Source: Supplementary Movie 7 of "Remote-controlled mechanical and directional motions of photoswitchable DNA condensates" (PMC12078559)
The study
The authors build cell-free, micrometre-scale condensates from synthetic Y-shaped DNA motifs that stick together through short single-stranded "sticky ends". Azobenzene inserted in the sticky ends is a light switch: UV is meant to weaken the pairing and visible light to restore it. They test how light changes the state of the material and whether it can generate flow or force.

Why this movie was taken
It belongs to the experiments in which light is confined to part of one liquid condensate. A digital mirror device restricts UV (360–370 nm) and visible light (460–495 nm) to a triangular or circular region about half the condensate's size; the operator alternates them by hand and repositions the region stepwise. This movie is from the low switching-frequency condition. Single greyscale transmitted-light view (probably phase contrast), 60× objective, about 36 °C. No cells are present. Other condensates are in the field, and the operator may shift the field of view. Printed clock: 0 to 300 s. Scale bar 50 µm.

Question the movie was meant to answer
What happens to the shape, size and position of a liquid DNA condensate when only part of it is repeatedly switched between UV and visible light?

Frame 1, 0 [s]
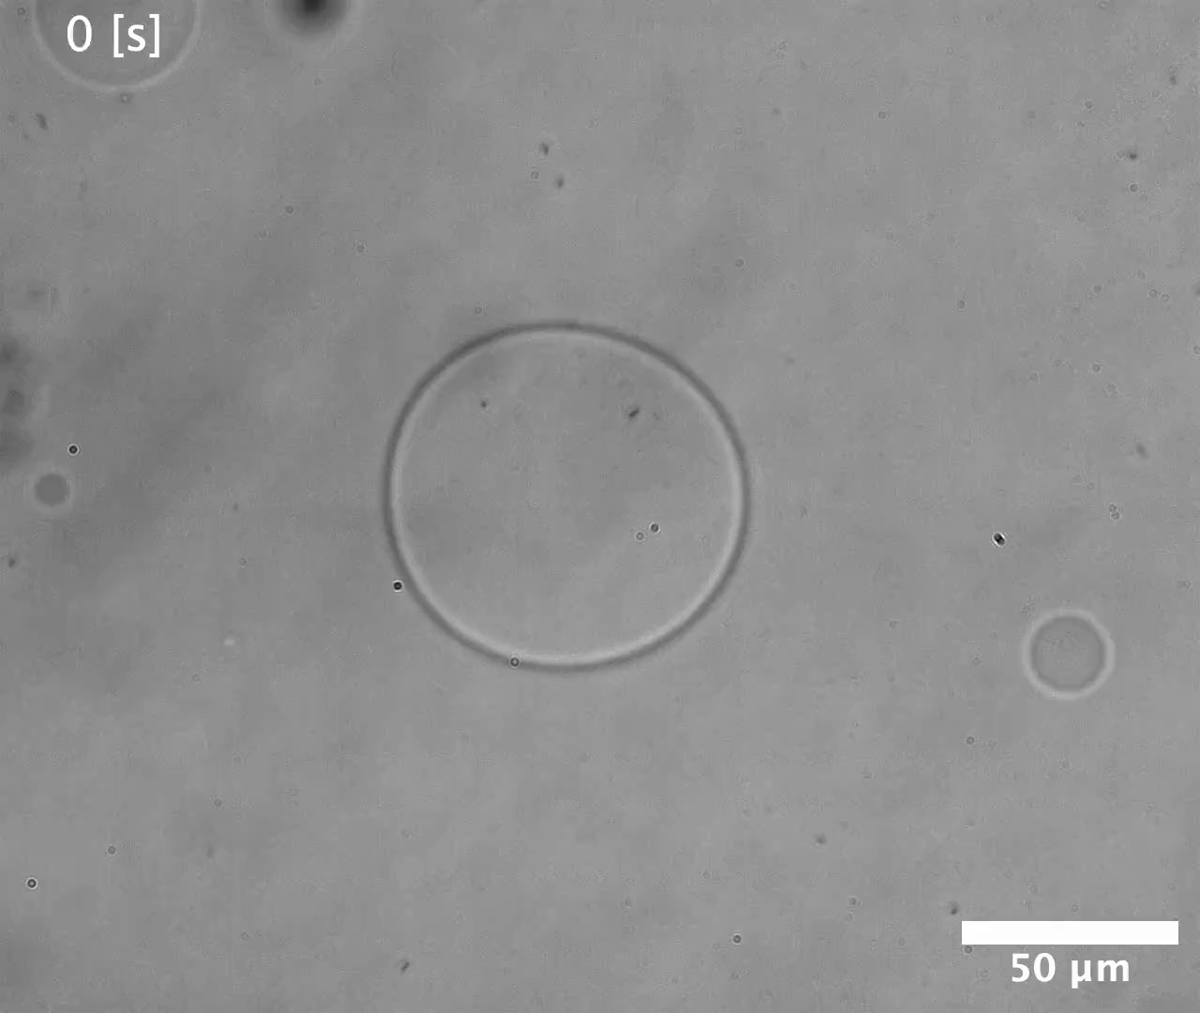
The large DNA droplet at the centre is at rest, with its network intact and its surface tension unopposed. It is built from Y-shaped motifs, each with three arms ending in sticky ends that pair weakly with neighbours. Near 36 °C these bonds should break and re-form continually, so the motifs stay together as a dense phase yet can flow past one another. The smooth, closed, nearly circular outline, about 80 µm across and very slightly wider than tall, fits a relaxed liquid, whereas a gel would probably keep an irregular shape. The interior is even, with no visible cavities or second phase, and the boundary appears because DNA-rich and dilute phases differ in refractive index. Smaller round condensates nearby, including one about 18 µm wide, serve as unilluminated comparisons.

In azobenzene chemistry generally, UV drives trans to cis, which disrupts base pairing, and visible light reverses it. Switching only part of this droplet should create a local difference in cohesion, and so in viscosity, surface tension and perhaps motif solubility. The test is whether that imbalance merely dissolves or deforms the lit side, or drives flow that moves the whole droplet. No response to light is visible yet, and a single frame cannot show whether illumination has begun.

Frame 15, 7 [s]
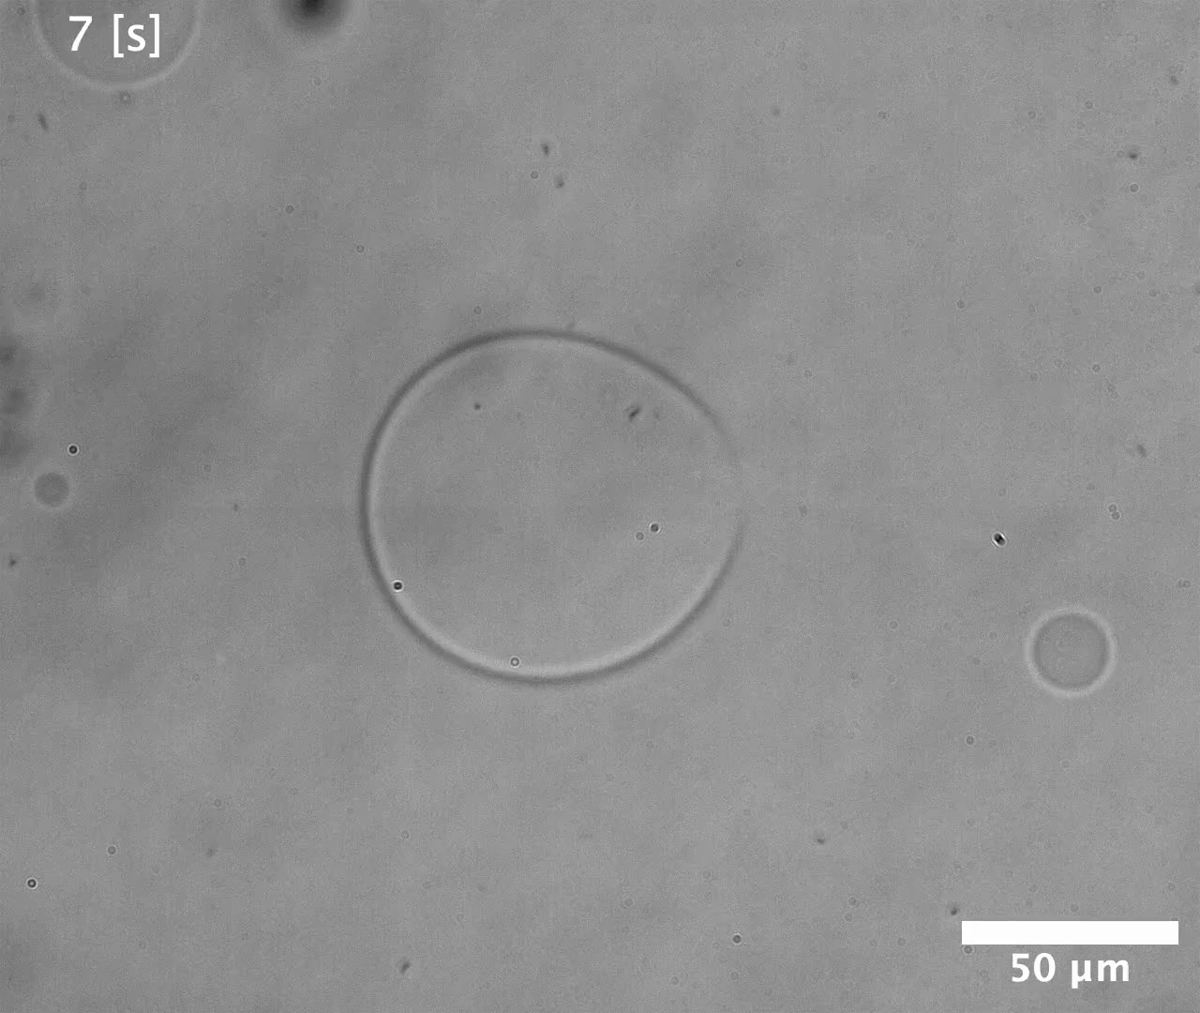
The droplet stays at rest for about 4 s, then responds to light on one side: its network flows toward the unlit side while the lit end loses its sharp boundary. A bright patch inside the right half at 5–6 s marks the illumination, most likely UV, though greyscale cannot identify the wavelength. The far edge already moves as the patch appears; by 7 s it has advanced about 5 µm and the lower edge about 3 µm. The small condensate ahead of that edge keeps its place, so this is not a field shift. An internal particle also moves 1–2 µm away from the lit side.

The lit end narrows and fades, making the droplet egg-shaped, as if sticky-end bonds had loosened and lowered the local DNA density and tension. Stronger tension over the unlit surface could drive Marangoni flow, although local swelling could also push material away. Simple dissolution would not explain the advancing far edge. The smaller neighbour barely changes, supporting a local effect; net propulsion is not yet established.

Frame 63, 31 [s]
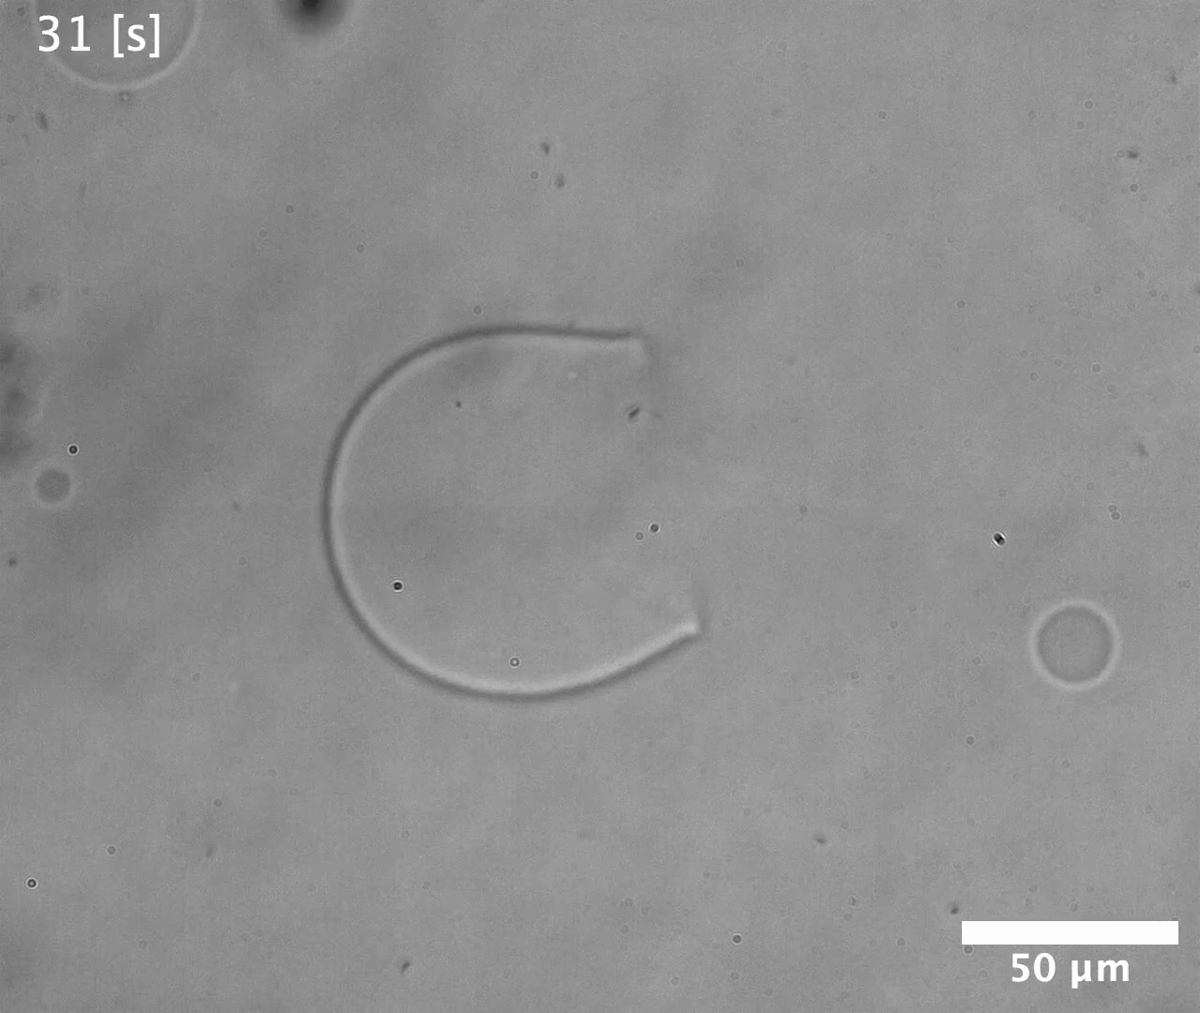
The lit side of the droplet now appears largely dispersed, and the cohesive remainder keeps shifting away from it although the bright patch went out after 6 s. The response therefore outlasts the light. Unmodified cis azobenzene is long-lived in the dark, with a half-life of days in benzene at 35 °C (PMC9951306), so the sticky ends probably stay unpaired. The closed boundary opens into a gap roughly 70 µm wide between its two ends, as expected if the density step between DNA-rich and dilute phases has been erased. No boundary re-forms here.

The far edge advances another 9 µm, at first near 1 µm/s but below 0.2 µm/s by the end, and an internal particle follows by about 4 µm. The fading is probably relaxation of an imbalance set up by one brief dose rather than a falling response to steady light, although the gap still widens.

The egg-like taper has reversed: the shoulders straighten and splay outward, ending in abrupt corners that a uniform liquid would round off. Those corners probably mark the limit of unpaired network, where tension drops sharply. Marangoni flow and swelling both remain possible. Neighbouring condensates stay intact, drifting only 1–2 µm.

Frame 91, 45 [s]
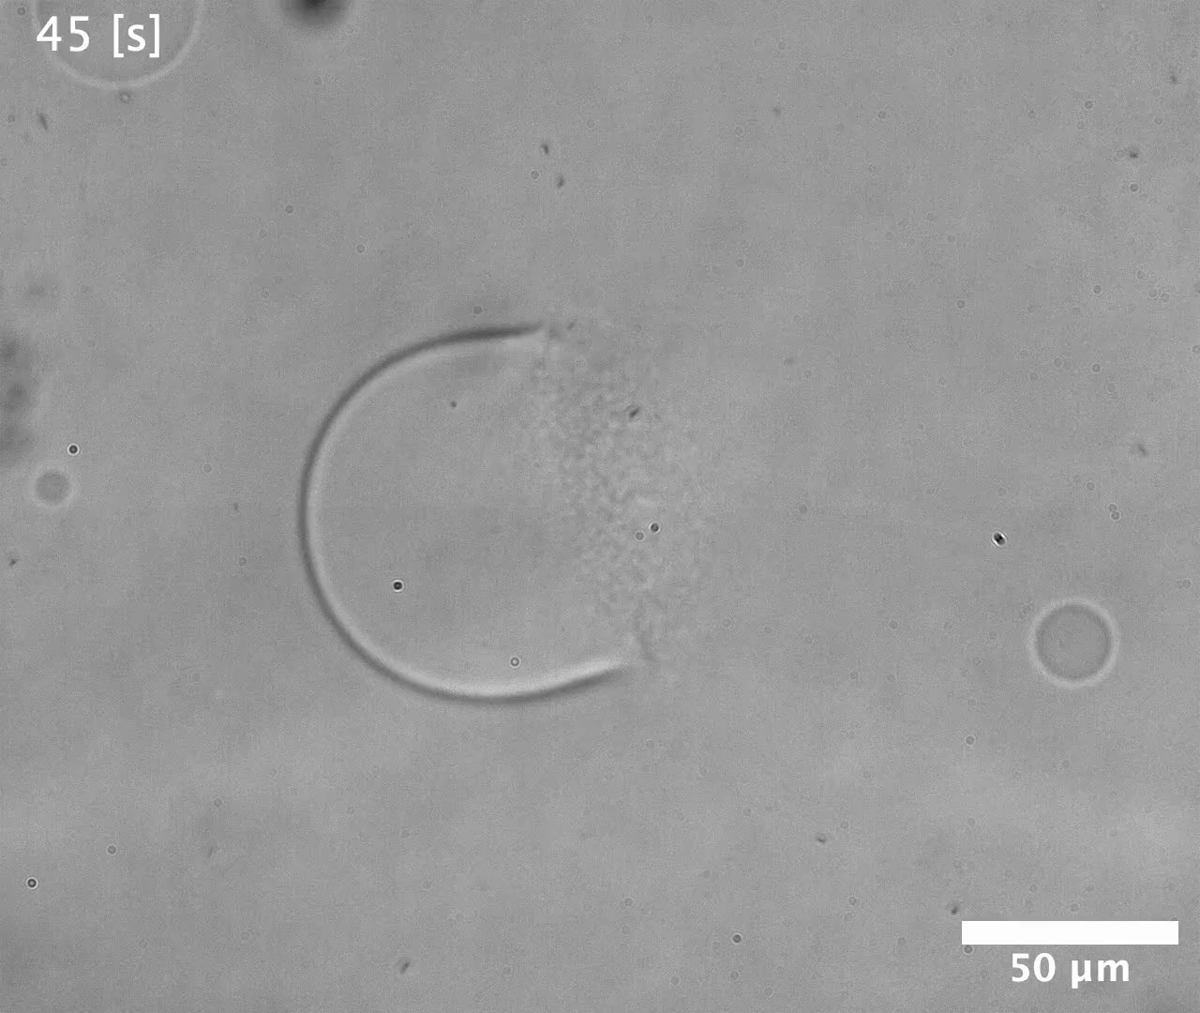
The dispersed DNA now begins to condense again, the first sign of recovery, but only after one more dissolution. A dim, broad patch over the open side at 32–33 s is probably a second UV dose, at nearly the same place as the first. The remainder then loses more material, its upper and lower ends receding about 24 and 15 µm. The far edge speeds up from below 0.2 to about 0.7 µm/s and gains another 5 µm, mostly before 40 s, then nearly stops. Fresh exposure thus renews the push, as expected if each dose sets up an imbalance that then relaxes.

The space beside the remainder is still smooth at 41 s. A much stronger flash at 42–44 s, probably visible light, is followed by 45 s by a grainy band about 80 µm long across the open face. Visible light would return azobenzene to trans, letting sticky ends pair and leaving the dissolved motifs supersaturated, so that many tiny DNA-rich domains form at once. Domains appearing across the whole band favour this over regrowth from the old edge, and show that much of the DNA had stayed nearby. Neighbouring condensates remain intact.

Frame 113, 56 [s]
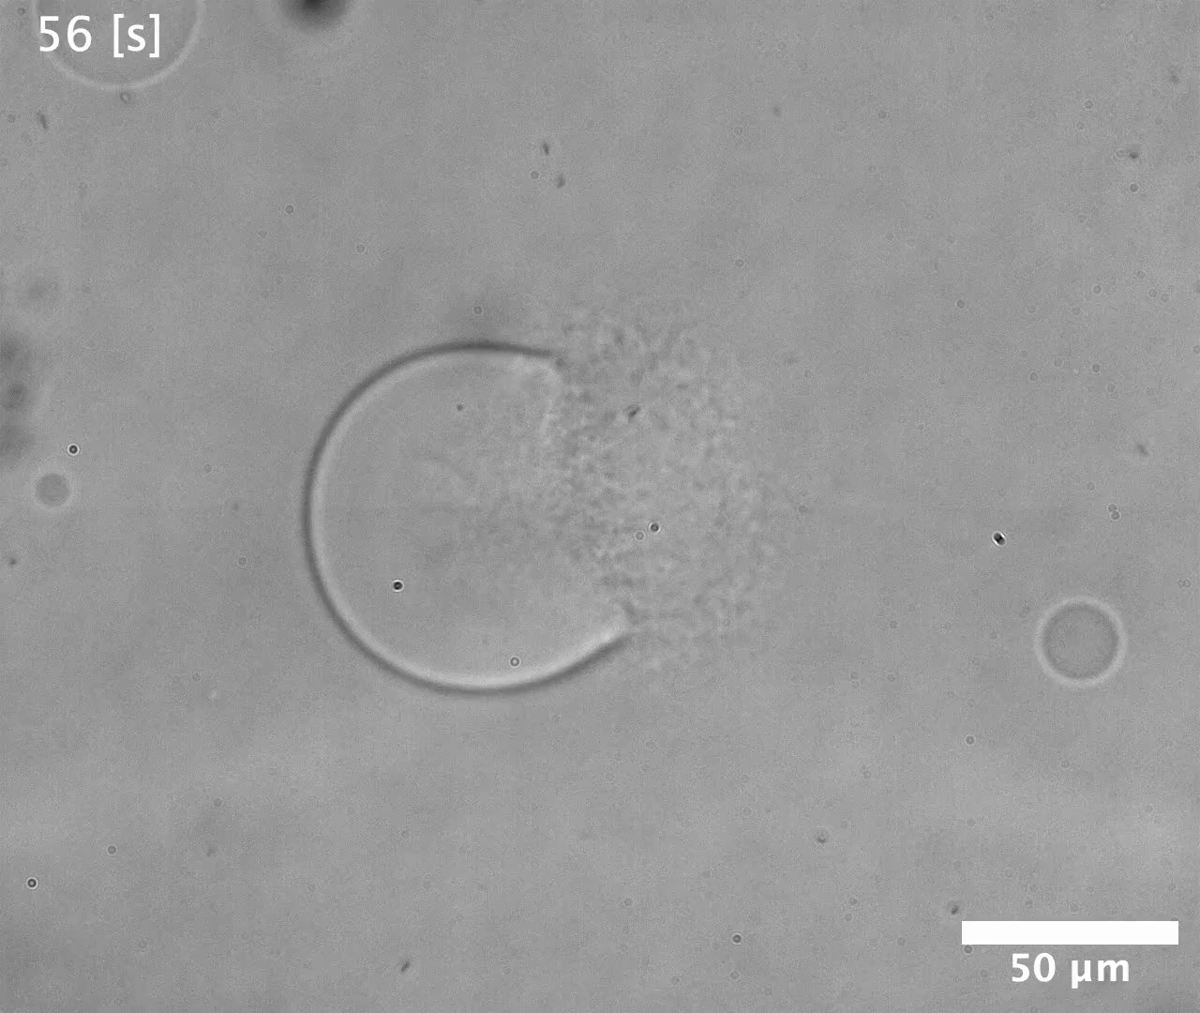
The returned cohesion now starts to pull the open droplet closed, while condensation spreads through the dispersed DNA. Grainy domains reach about 15 µm farther out, mostly by 50 s, and also appear fainter inside the remainder. The outer DNA is probably more dilute and crosses the condensation threshold later, though outward transport could contribute. The domains are still a mottled mesh with no common outer boundary, so fusion and coarsening lag behind nucleation.

The remainder contracts gradually: its two ends draw together, narrowing the opening from about 80 to 66 µm, and the splayed shoulders turn inward. A faint edge runs down from the upper corner, perhaps a new interface. The far edge slips back only 1–1.5 µm toward the lit side, so recovery has undone little of the earlier advance. Restored surface tension or shrinkage of the re-bonding network could cause both movements. Another flash at 54 s, probably visible light, brings no reversal by 56 s.

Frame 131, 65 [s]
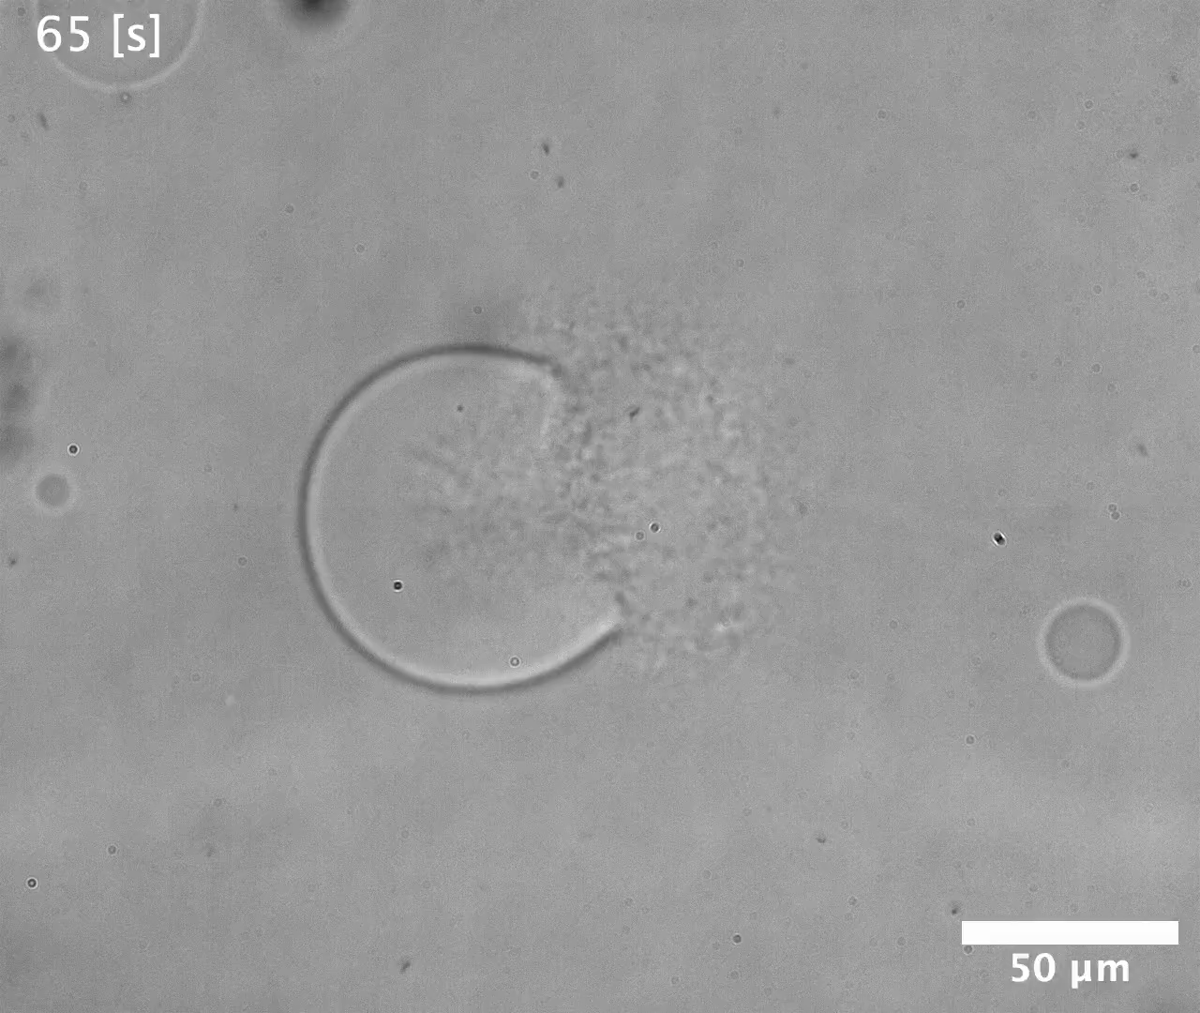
The re-bonding DNA keeps coarsening, and the cohesive remainder keeps closing slowly, but the two have not merged into one droplet. Outside the remainder, the grains become larger and more distinct and the mesh looks more open by 65 s, as expected if small DNA-rich domains fuse or draw in nearby motifs. The grainy zone also spreads a few micrometres outward, including around the upper corner. Streaks sharpen inside the remainder, suggesting that its partly dissolved interior is separating too, although material above or below the focal plane could contribute.

The corners turn further inward, narrowing the opening from about 66 to 59 µm, and the faint edge below the upper corner persists. This favours continued rounding by surface tension, though network shrinkage remains possible. The far edge creeps outward about 1 µm, roughly cancelling the earlier slip-back, while the internal particle stays put. The shape is therefore relaxing with little bulk transport, much more slowly than the initial light-driven push.

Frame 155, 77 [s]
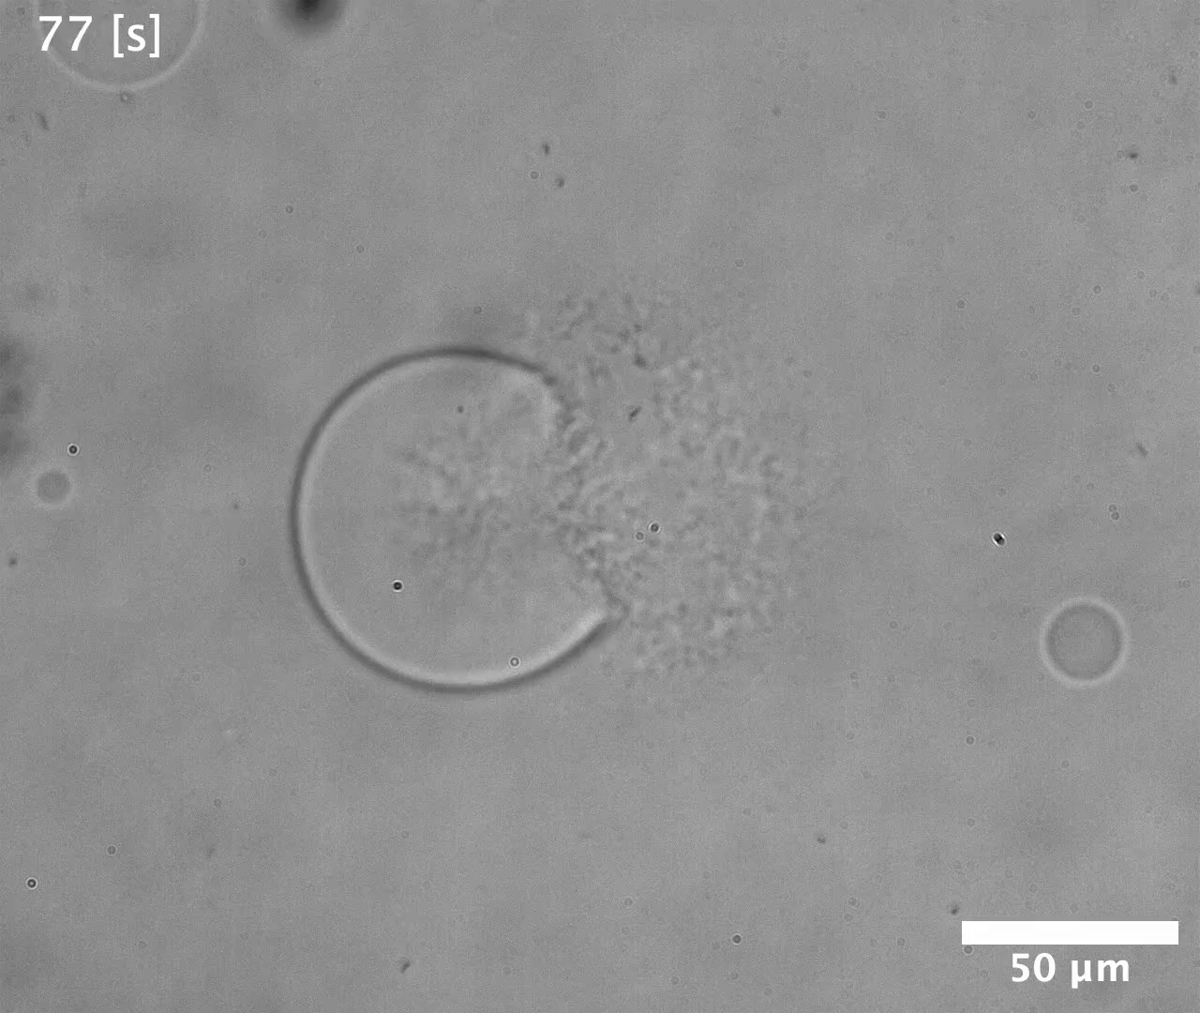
The cohesive remainder keeps rounding, and its far edge creeps outward again while the DNA network is re-bonding rather than dissolving. That edge advances about 2 µm at a fairly steady 0.2 µm/s, and the corners draw in. However, the internal particle that followed the earlier push stays put, so this looks like slow reshaping of the boundary rather than transport of the whole body. Strong flashes at 66–68 and 72–74 s, probably visible light, bring no fresh loss of the boundary.

The opening narrows from about 59 to 56 µm, and the top drops slightly. Surface tension drawing the rim inward could make the far side bulge, although residual tension differences or contact with the swollen mesh could also contribute.

Domains coarsen and become more distinct inside the remainder, supporting continued phase separation there, yet no smooth interface seals the open face.

